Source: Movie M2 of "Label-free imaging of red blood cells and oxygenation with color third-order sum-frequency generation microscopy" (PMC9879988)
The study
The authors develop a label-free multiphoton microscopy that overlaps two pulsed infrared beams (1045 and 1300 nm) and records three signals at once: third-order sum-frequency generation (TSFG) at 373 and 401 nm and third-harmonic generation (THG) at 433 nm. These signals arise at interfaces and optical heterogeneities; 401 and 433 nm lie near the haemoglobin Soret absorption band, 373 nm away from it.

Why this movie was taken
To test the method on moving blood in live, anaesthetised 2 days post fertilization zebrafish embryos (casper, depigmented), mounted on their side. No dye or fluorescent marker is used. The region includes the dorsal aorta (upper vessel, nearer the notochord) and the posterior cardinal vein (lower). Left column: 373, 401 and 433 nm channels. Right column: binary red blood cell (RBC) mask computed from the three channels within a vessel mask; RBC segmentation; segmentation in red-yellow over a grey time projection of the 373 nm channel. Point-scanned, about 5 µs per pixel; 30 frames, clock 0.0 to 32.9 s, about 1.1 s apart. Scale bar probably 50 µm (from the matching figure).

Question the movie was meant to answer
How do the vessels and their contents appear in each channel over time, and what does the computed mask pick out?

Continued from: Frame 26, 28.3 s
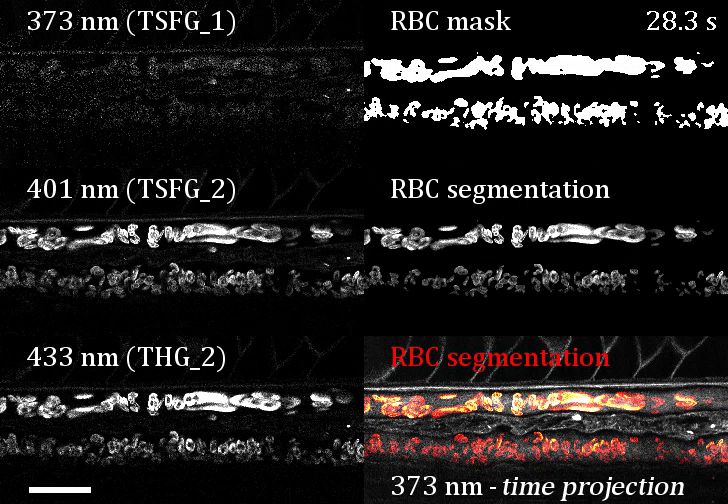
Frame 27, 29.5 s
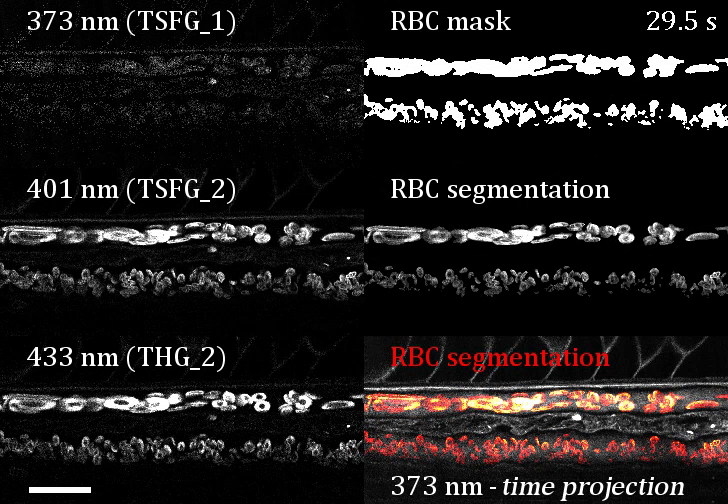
The heart has again replaced the aortic red cells, but the row of narrow, upright cells has not returned. Between the stretched groups there are now short ovals at one place and nearly circular rings about 12 µm across (assumed scale) at another. If the beam steps along the vessel, these rings were probably sampled in slow flow, so my suggestion that narrow cells mark peak flow between two speed matches gains no support here; it may hold only for some beats, or those cells may have been edge-on.

The first stretched cell is about 45 µm long and keeps its outer rim and inner outline elongated together, again fitting a distorted nucleated erythrocyte. Several aortic cells show clearer dark centres at 433 nm than at 401 nm, so the two channels probably weight haemoglobin and interfaces differently. Groups of aortic cells are traceable at 373 nm.

Venous cells have rearranged but stay small, crowded and dim. Their mask remains fragmented, while the aortic mask fuses neighbours yet keeps a plasma slit between two thin streaks.

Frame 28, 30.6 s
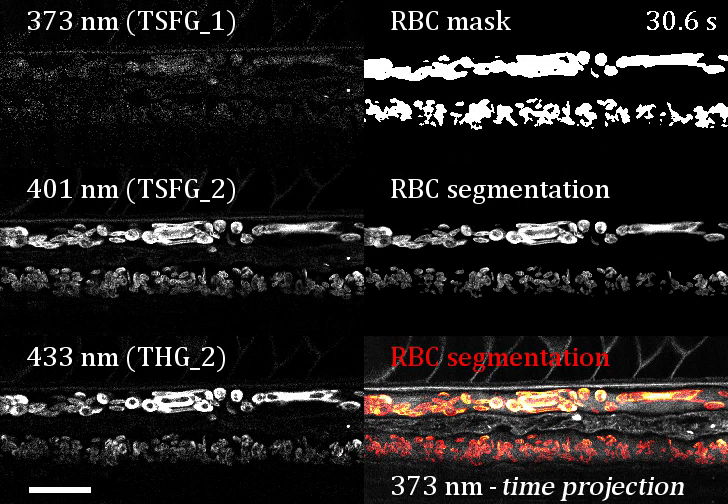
Pulsatile flow has again replaced the aortic red cells, leaving two strongly stretched groups separated by separate, nearly round cells about 10 µm across (assumed scale). In the first group, about 50 µm long, parallel cells across most of the lumen start and stop at nearly the same levels. They were probably swept along together, so the speed difference across the lumen that I suggested at 21.5 s is not a constant feature.

The round cells suggest slow flow between the groups, unless they moved at about twice the beam's pace, which would leave their length unchanged. If the beam steps along the vessel, two separate heartbeats are thus somewhat more likely here than two speed matches in one. The groups' centres lie about 95 µm apart, close to the 14.7 s spacing, so roughly 2.5 beats per second regains some support.

The second group is a streak about 70 µm long with a compact head and forked far end, either one cell caught through changing flow or several overlapping. Plasma beside it stays dark. The bundle is traceable at 373 nm.

Venous cells have rearranged but remain dim and unstretched; the mask still fragments them.

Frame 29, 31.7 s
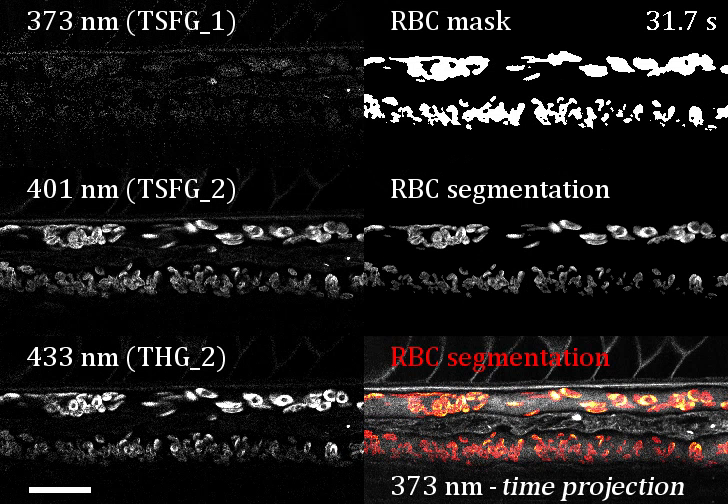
Pulsatile flow has again replaced the aortic red cells, and neither long bundle has a counterpart: an almost continuous chain has given way to a dense cluster, sparse slender cells in plasma, then ovals about 20 µm long (assumed scale) and rings. With no two stretched groups to compare, this set does not test my 2.5 beats per second.

A thin streak about 50 µm long runs along the notochord-side wall, directly above compact, tangled rings. Heartbeat phase alone cannot explain both shapes at the same level of the vessel, so neighbouring cells may differ in speed at times, as suggested at 21.5 s. If the wall cell kept near the beam's pace, faster axial cells could look compact or folded. This remains a guess, since cells measured elsewhere moved at the same peak speed at the aorta's centre and edge (PMC1955438); several edge-on cells in a row would also look like this.

In the vein, more cells are upright or hooked, perhaps moving against the scan, and one arch stands out brightly. The mask keeps the aortic wall streak but fuses it with the cluster, and still fragments the vein.

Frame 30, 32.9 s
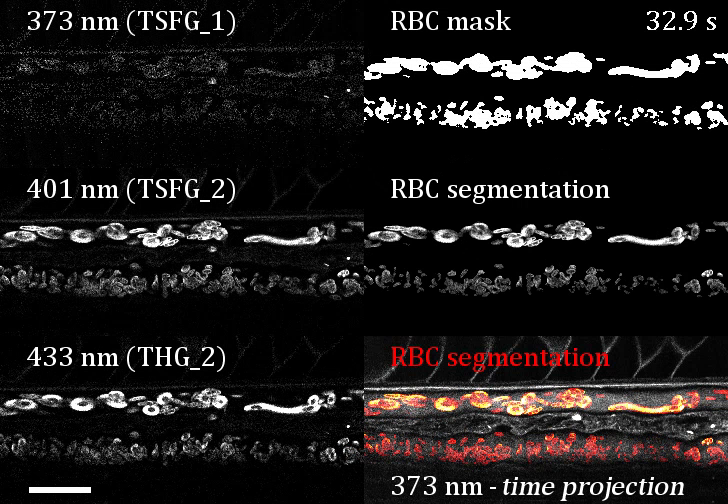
Flow has replaced the aortic red cells once more, and the tangled cluster and notochord-side wall streak have given way to a chain of ovals, rings and small clumps, a short plasma gap, then a streak about 60 µm long (assumed scale). Plasma surrounds most of this streak, so one stretched erythrocyte is more likely here than several overlapping cells. If the beam steps along the vessel, a 12 µm cell would have to move within roughly 20% of the beam's pace to look this long. The streak runs near the vein-side wall, then bends across the lumen to compact rings, probably recording a sideways shift before or after a speed change. It is traceable at 373 nm.

Venous cells remain small and crowded; the brightest again sit at the end that held the bright arch, so local optical conditions probably contribute. The mask still drops dim venous cells and fuses the aortic chain: to the end, it locates red cells without giving reliable counts or true shapes.

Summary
The heart drives blood tailward through the dorsal aorta, and the posterior cardinal vein returns it. From 0.0 to 32.9 s both vessels carried red cells, and flow renewed them so completely every 1.1 s that no cell could be followed, while the vessel borders held still. Direction, speed and heart rate therefore stay unmeasured. Aortic load varied, from near-continuous chains (17.0 s) to clumps separated by plasma (27.2 s). Aortic cells ranged from rings about 12 µm across (assumed scale) to streaks and dumbbells of 45–70 µm (18.1, 30.6, 32.9 s) and a 90 µm bundle (20.4 s). These long shapes are probably not true cell shapes. The beam appears to step along the vessel at about 0.26 mm/s, so it draws out cells that briefly move at its pace. Published aortic peaks at this age are 1.5–2.5 mm/s, with short reversals (PMC1955438), so streaks need not mark the fastest flow. Stretched groups tended to recur about 110 µm, or 0.4 s, apart. This only weakly supports 2.5 beats per second, close to the 162 per minute known at this age (PMC10721208). Venous cells stayed crowded, dim and slightly narrowed along the vessel, as expected for movement against the scan. A straight-edged cluster (21.5 s) hinted at a venous pulse, but venous shapes showed no consistent relation to aortic stretching.

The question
The movie answers it clearly for what each channel shows and partly for the mechanism and the mask. In every frame red cells stand out at 401 and 433 nm, about 15 times brighter than plasma in the aorta, while plasma gaps stay dark (13.6, 27.2 s). At 373 nm they are faint but still about four times brighter than plasma, often as filled patches (18.1, 32.9 s); notochord borders and tissue between the vessels emerge best in the time projection. This fits haemoglobin resonance, and the study's single-cell spectra agree: zebrafish red-cell cytoplasm is nearly dark in harmonic light near 373–390 nm and bright from about 397 nm. Without a haemoglobin-free control, interfaces, laser power and display scaling could still contribute. The mask picks out red cells and excludes most plasma, but fuses aortic neighbours (0.0, 18.1 s) and fragments or drops dim venous cells (27.2, 32.9 s). Because it was confined to the vessels beforehand, it does not test rejection of other tissue. It locates cells without reliably counting them.

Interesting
First, some aortic cells at the same level differ strongly in stretch (21.5, 31.7 s), while others start and stop together (30.6 s). The speed profile across the lumen may change during each heartbeat. Confidence is low, because orientation also matters and other work found equal cell speeds at the aorta's centre and edge. Fast line scans at several depths, synchronised to heartbeat video, would test it.

Second, venous cells are dimmer than aortic ones throughout. Lower oxygenation could shift the Soret band, but the loss is as large at 373 nm, away from that band, as at 401 nm (both near 0.58 of the aortic level). One venous stretch was also dim in every frame. Depth, overlying tissue or orientation are therefore more likely. The loss is slightly greater at 433 nm, which leaves room for a small haemoglobin effect; confidence in that is low. Comparing 401/433 nm ratios at matched depth, under hypoxia or carbon monoxide, would help separate these.

Third, many cells have dark centres (10.2, 27.2 s). Averaged over the rings, these are deepest at 433 nm, shallower at 401 nm and almost filled in at 373 nm. A nucleus that excludes haemoglobin explains this well, and the study's spectra show the same pattern of a dark core near the Soret band but not near 373 nm. Confidence is high for nuclei and moderate for the channel difference. A nuclear marker imaged in slowed or stopped blood would test this.

